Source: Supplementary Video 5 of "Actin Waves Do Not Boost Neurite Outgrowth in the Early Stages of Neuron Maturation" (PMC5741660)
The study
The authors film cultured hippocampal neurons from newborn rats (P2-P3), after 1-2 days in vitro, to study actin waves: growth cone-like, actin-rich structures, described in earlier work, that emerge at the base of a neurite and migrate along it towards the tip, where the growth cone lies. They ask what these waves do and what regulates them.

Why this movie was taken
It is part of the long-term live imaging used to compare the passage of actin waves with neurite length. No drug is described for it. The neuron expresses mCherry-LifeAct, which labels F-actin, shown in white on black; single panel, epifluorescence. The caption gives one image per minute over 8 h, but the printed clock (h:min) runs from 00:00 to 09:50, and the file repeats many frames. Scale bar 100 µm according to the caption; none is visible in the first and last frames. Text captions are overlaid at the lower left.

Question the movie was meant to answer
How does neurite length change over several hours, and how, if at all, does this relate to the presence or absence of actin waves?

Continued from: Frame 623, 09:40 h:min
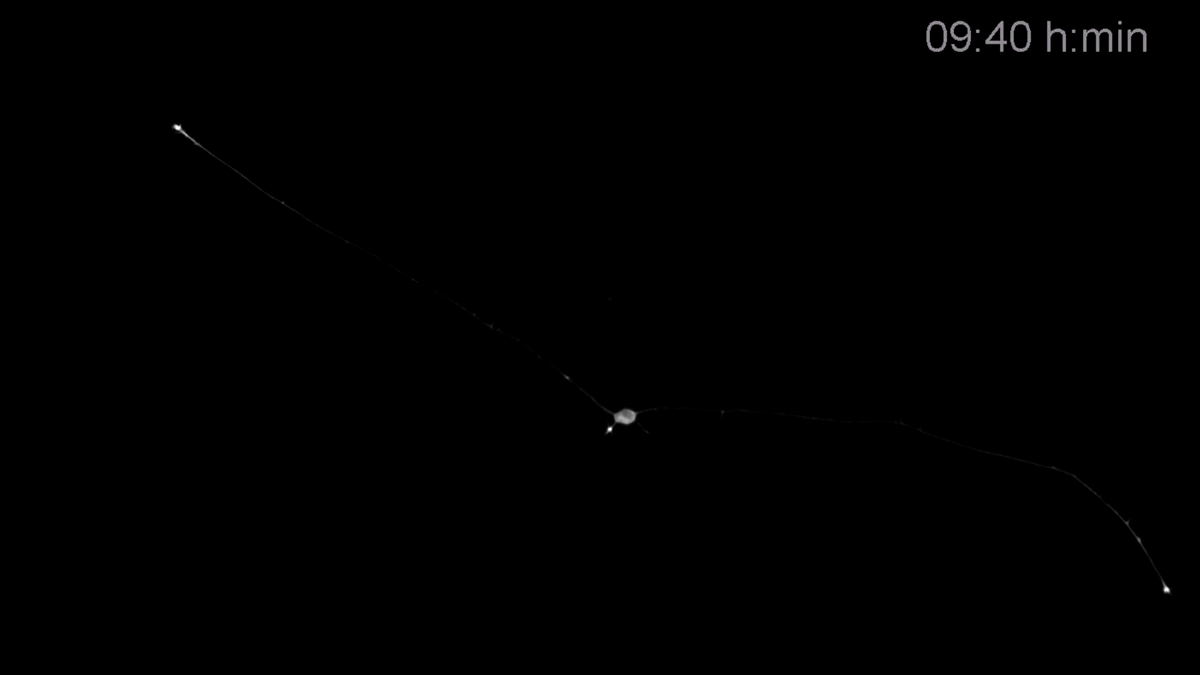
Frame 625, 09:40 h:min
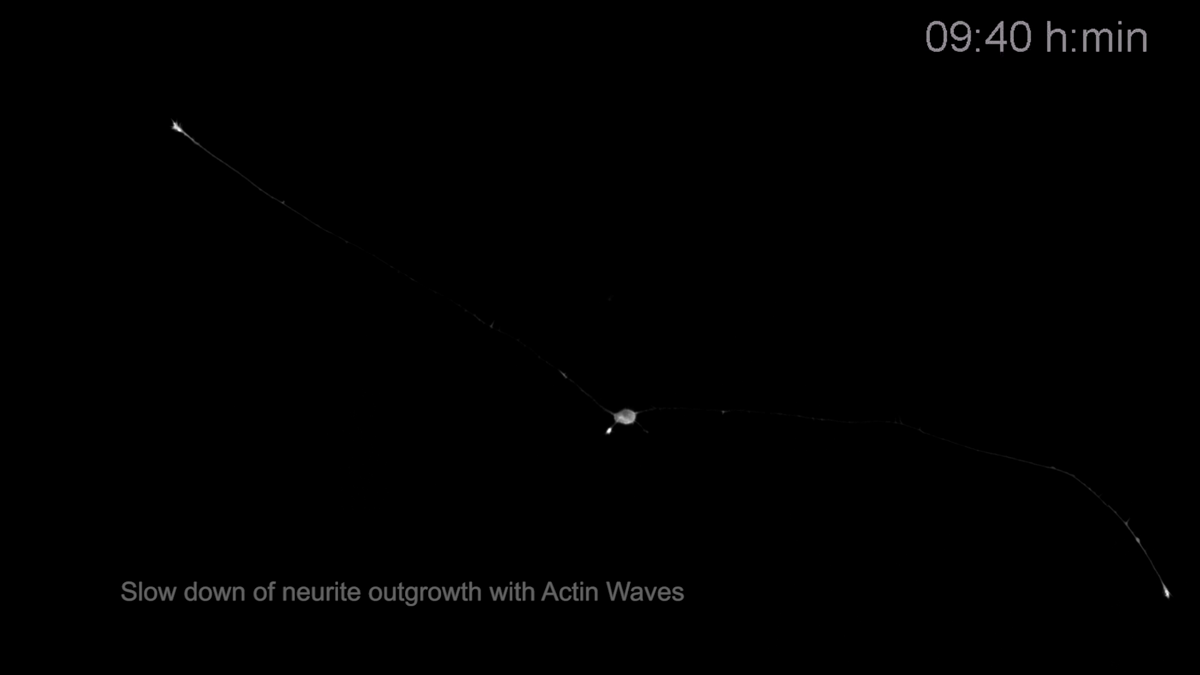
The F-actin patch on the younger neurite moves outward again, ending roughly 7% farther from the soma and stretched along the shaft, so the lack of movement in the last step was not a permanent stop. The faint spot ahead of it holds its position and puts out a fine side spike, so the patch is moving relative to the shaft. This supports a small wave, although a growth cone-like form is still missing.

Meanwhile the younger growth cone splays but makes no measurable advance, while the longest neurite's cone gains about half a percent. A new author caption links waves to slower outgrowth. That could reflect competition for actin or regulators, but this step is too short to test it. The longest neurite had slowed about an hour before its own wave set out at 08:00, so waves cannot be its only brake, and it has sped up only since that wave died. This second observation would fit the caption, but it is a single case.

F-actin on the third neurite becomes smooth and compact without moving clearly outward, as the tip of a shortened neurite could.

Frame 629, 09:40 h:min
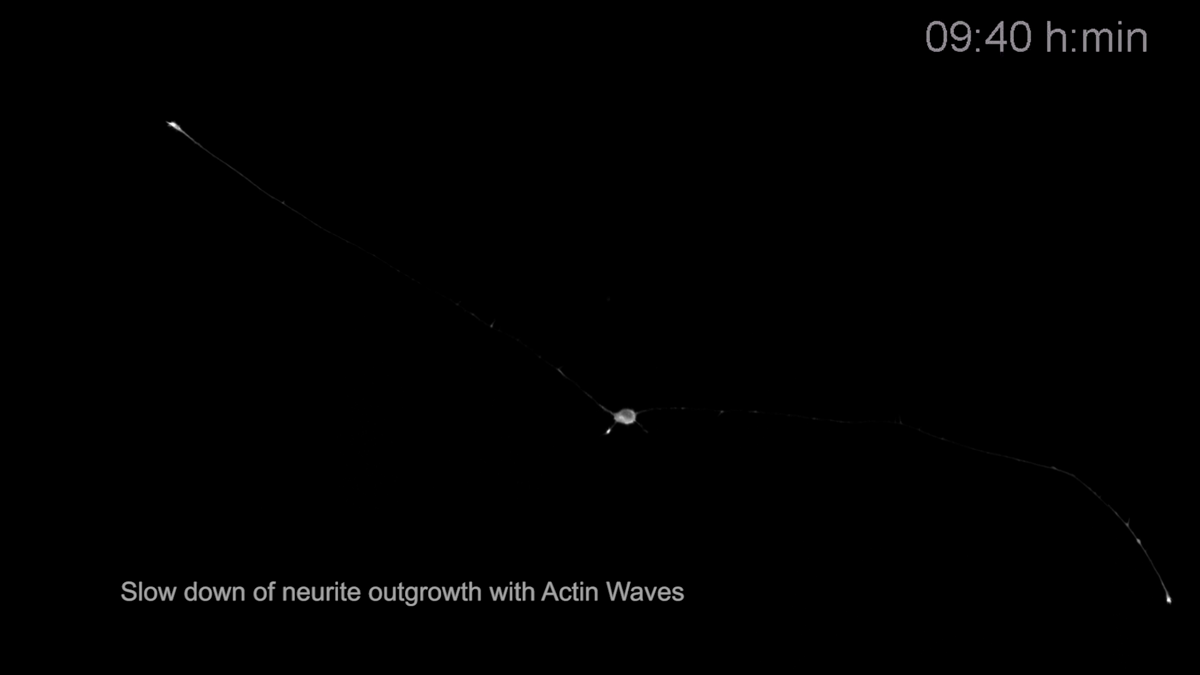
The growth cones of both long neurites advance again, each by about 1%, while the F-actin patch on the younger neurite keeps travelling. Over this short interval, then, a moving patch and tip growth coexist, with no slowdown in the neurite that carries it. This does not refute the authors' caption, because slowing may only show over a longer period or with a larger wave. The younger cone folds from a splayed to a narrow, pointed form as it moves, perhaps turning the preceding pause and exploration into forward growth.

The patch ends roughly 8% farther from the soma, stretched along the shaft, while the spiked spot ahead stays put. Directed movement over stationary actin further supports a small wave. F-actin also strengthens slightly at this neurite's base late on, but it is too faint and brief to call a second wave.

On the third neurite, F-actin becomes elongated and pointed but barely moves outward, which favours remodelling of a neurite tip over further wave travel.

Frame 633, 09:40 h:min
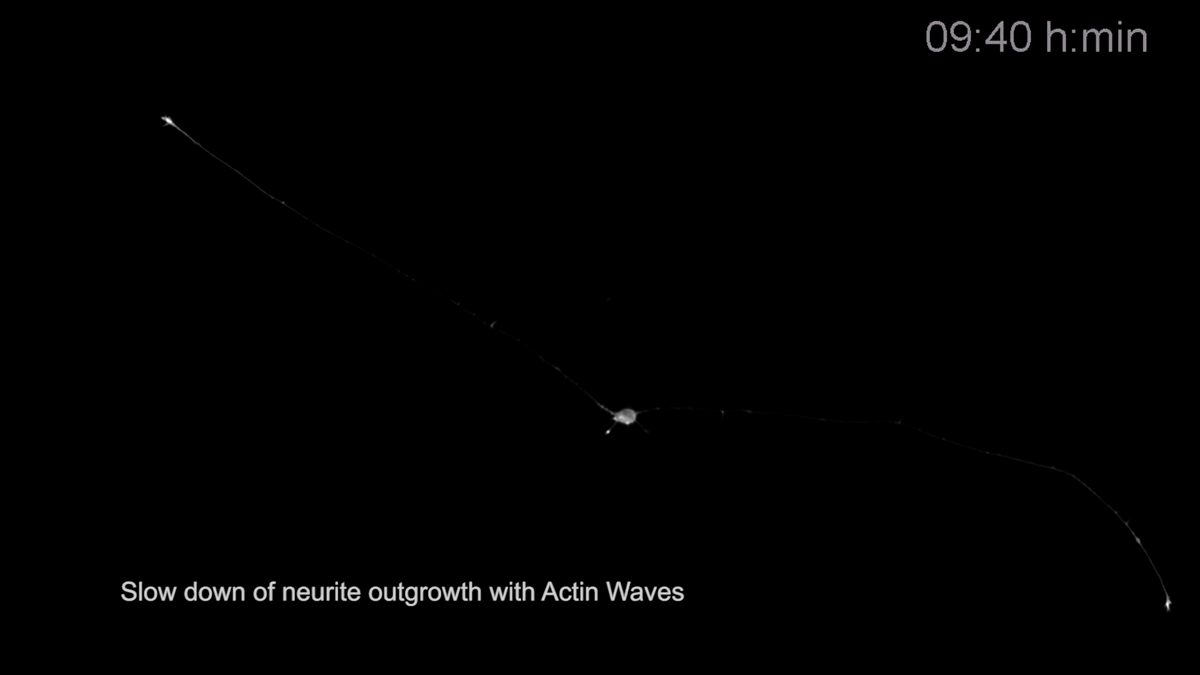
The younger neurite's tip keeps growing while its travelling F-actin patch weakens. The growth cone advances by 1-2% of neurite length and ends splayed, whereas the longest neurite's cone gains about 1% and becomes longer and more irregular. The neurite carrying the patch is thus still not the slower one. This interval shows no wave-linked slowdown, although it is too short to test the authors' caption.

The patch edges slightly outward, then stops and dims, losing much of its stretched form. Filament disassembly now probably outpaces assembly, so this small wave may be dying out, although earlier dimming was followed by renewed movement.

At the same neurite's base, F-actin condenses into a brighter spot and persists as a short beaded stretch. This strengthens the earlier hint of a second wave starting there, but without outward movement it could be only a local patch. On the third neurite, F-actin shrinks and dims in place, so any wave there has stopped travelling.

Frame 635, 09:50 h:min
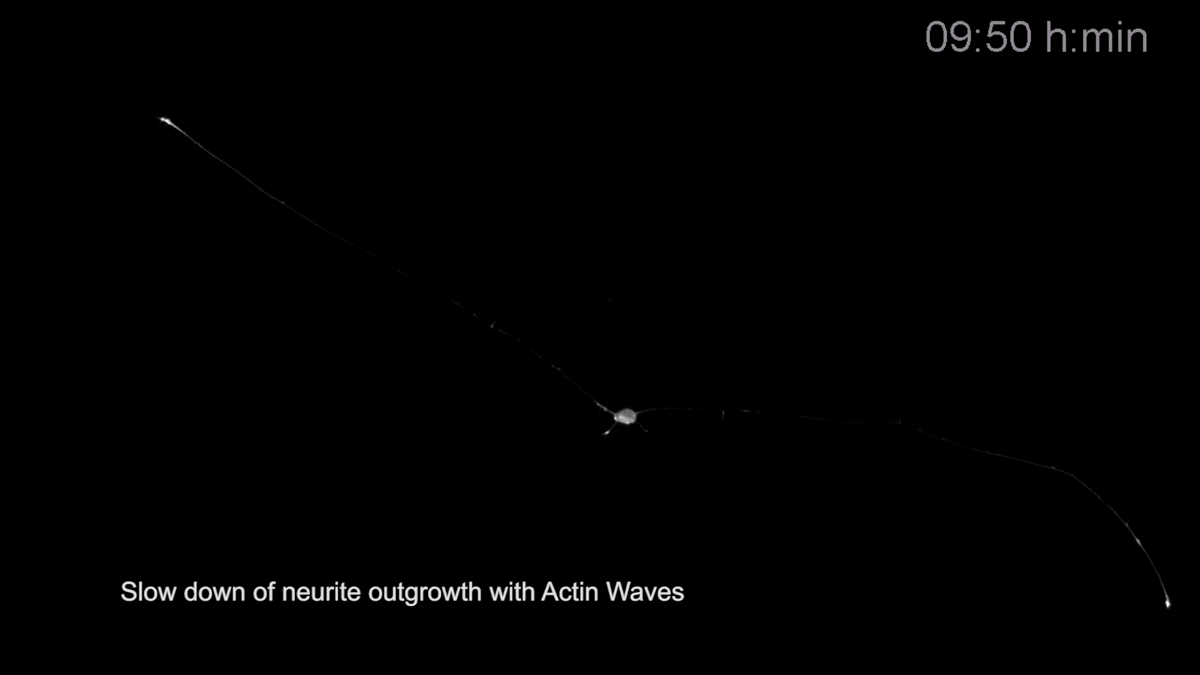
The younger neurite now seems to be launching a second actin wave from its base. The beaded F-actin there brightens, extends slightly farther from the soma and puts out fine side spikes. It is therefore more growth cone-like than the first patch, and a static patch is less likely, though it still touches the soma and could be a local burst of protrusions. New filament assembly, probably branched and bundled, would explain the brightening and spikes.

The first patch stays dim and splits into two faint spots, one near its old position and one just beyond. It has weakened further, but is not clearly gone.

This neurite's growth cone folds from a splayed to a narrow form and gains under 1%, while the longest neurite's cone becomes compact with no measurable advance. The neurite carrying the wave candidates is again not the slower one, so this step shows no wave-specific slowdown. On the third neurite, F-actin lengthens outward slightly and frays at its end, as the tip of a shortened neurite could.

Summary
The neuron extends neurites from their tips: growth cones turn over F-actin (LifeAct) and probably pull on adhesions, while unlabelled microtubules and membrane presumably fill the shafts. By 09:10 the first neurite is more than fivefold longer, and a second, born in an early burst of protrusion around the soma, reaches about 90% of its length. A third, short neurite stops growing near 02:20 and then withdraws, starting as a small F-actin swelling leaves the soma along it (02:50–03:20).

The long shafts carry no wave between about 01:00 and 08:00. Then a spiked wave runs along the basal 15% of the first neurite (08:00–09:00) and fades; its cone, already slowed, stalls near 09:20 and restarts after F-actin reconcentrates there. From 09:20 a smaller wave travels along the second neurite at about one and a half times its cone's speed and fades by 09:50, while another swelling leaves the soma along the third.

The recording continues to 14:50. A second wave starts on the second neurite near 09:50 and others follow repeatedly; the farthest reaches about half its length near 14:00. Axon identity is unresolved.

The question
Neurites clearly lengthen for hours without waves.

The slowdown with waves is partly supported. During its first waves (09:10–12:40) the second neurite slows by only about a sixth. It then almost stops, shortening slightly at the end, while waves keep leaving the soma. So waves accompany slow outgrowth, but the timing is loose: growth continues through the first few waves, and the first neurite slowed an hour before its own wave and sped up after it died. Its tip reaches the movie's edge near 11:30, so its later length is unknown. No wave is seen to reach a long neurite's tip, so the effect of arrival, often a growth spurt at one day in vitro (PMC4805541), is untested. Neurite length or age could drive both changes. One neuron cannot establish cause.

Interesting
1. The second neurite nearly catches up as the longest slows (from 07:00). They may compete for material, or the longest cone may meet poorer adhesion. The timing is sure, the cause is not. Cutting one neurite and measuring the other would test competition; axonal markers would show which is the axon.

2. Waves leave the soma into all three neurites, become frequent after 09:20 and die before the long neurites' tips. The neuron may release them more often with age, and long shafts may exhaust them. Confidence is high for the pattern, low for the reason. Imaging Rac or Cdc42 activity with LifeAct would show what triggers waves; comparing shorter and longer neurites would test why they fade.

3. Small actin spots on the shafts stay fixed while waves pass and cones advance, and some put out spikes. Near where the longest neurite's cone paused at 09:20, a side branch grows after about 13:20. Pausing may leave a site competent to branch. The coincidence in place is fairly certain, the link a guess. Microtubule and adhesion markers, and mapping pauses against branches in many neurons, would test it.

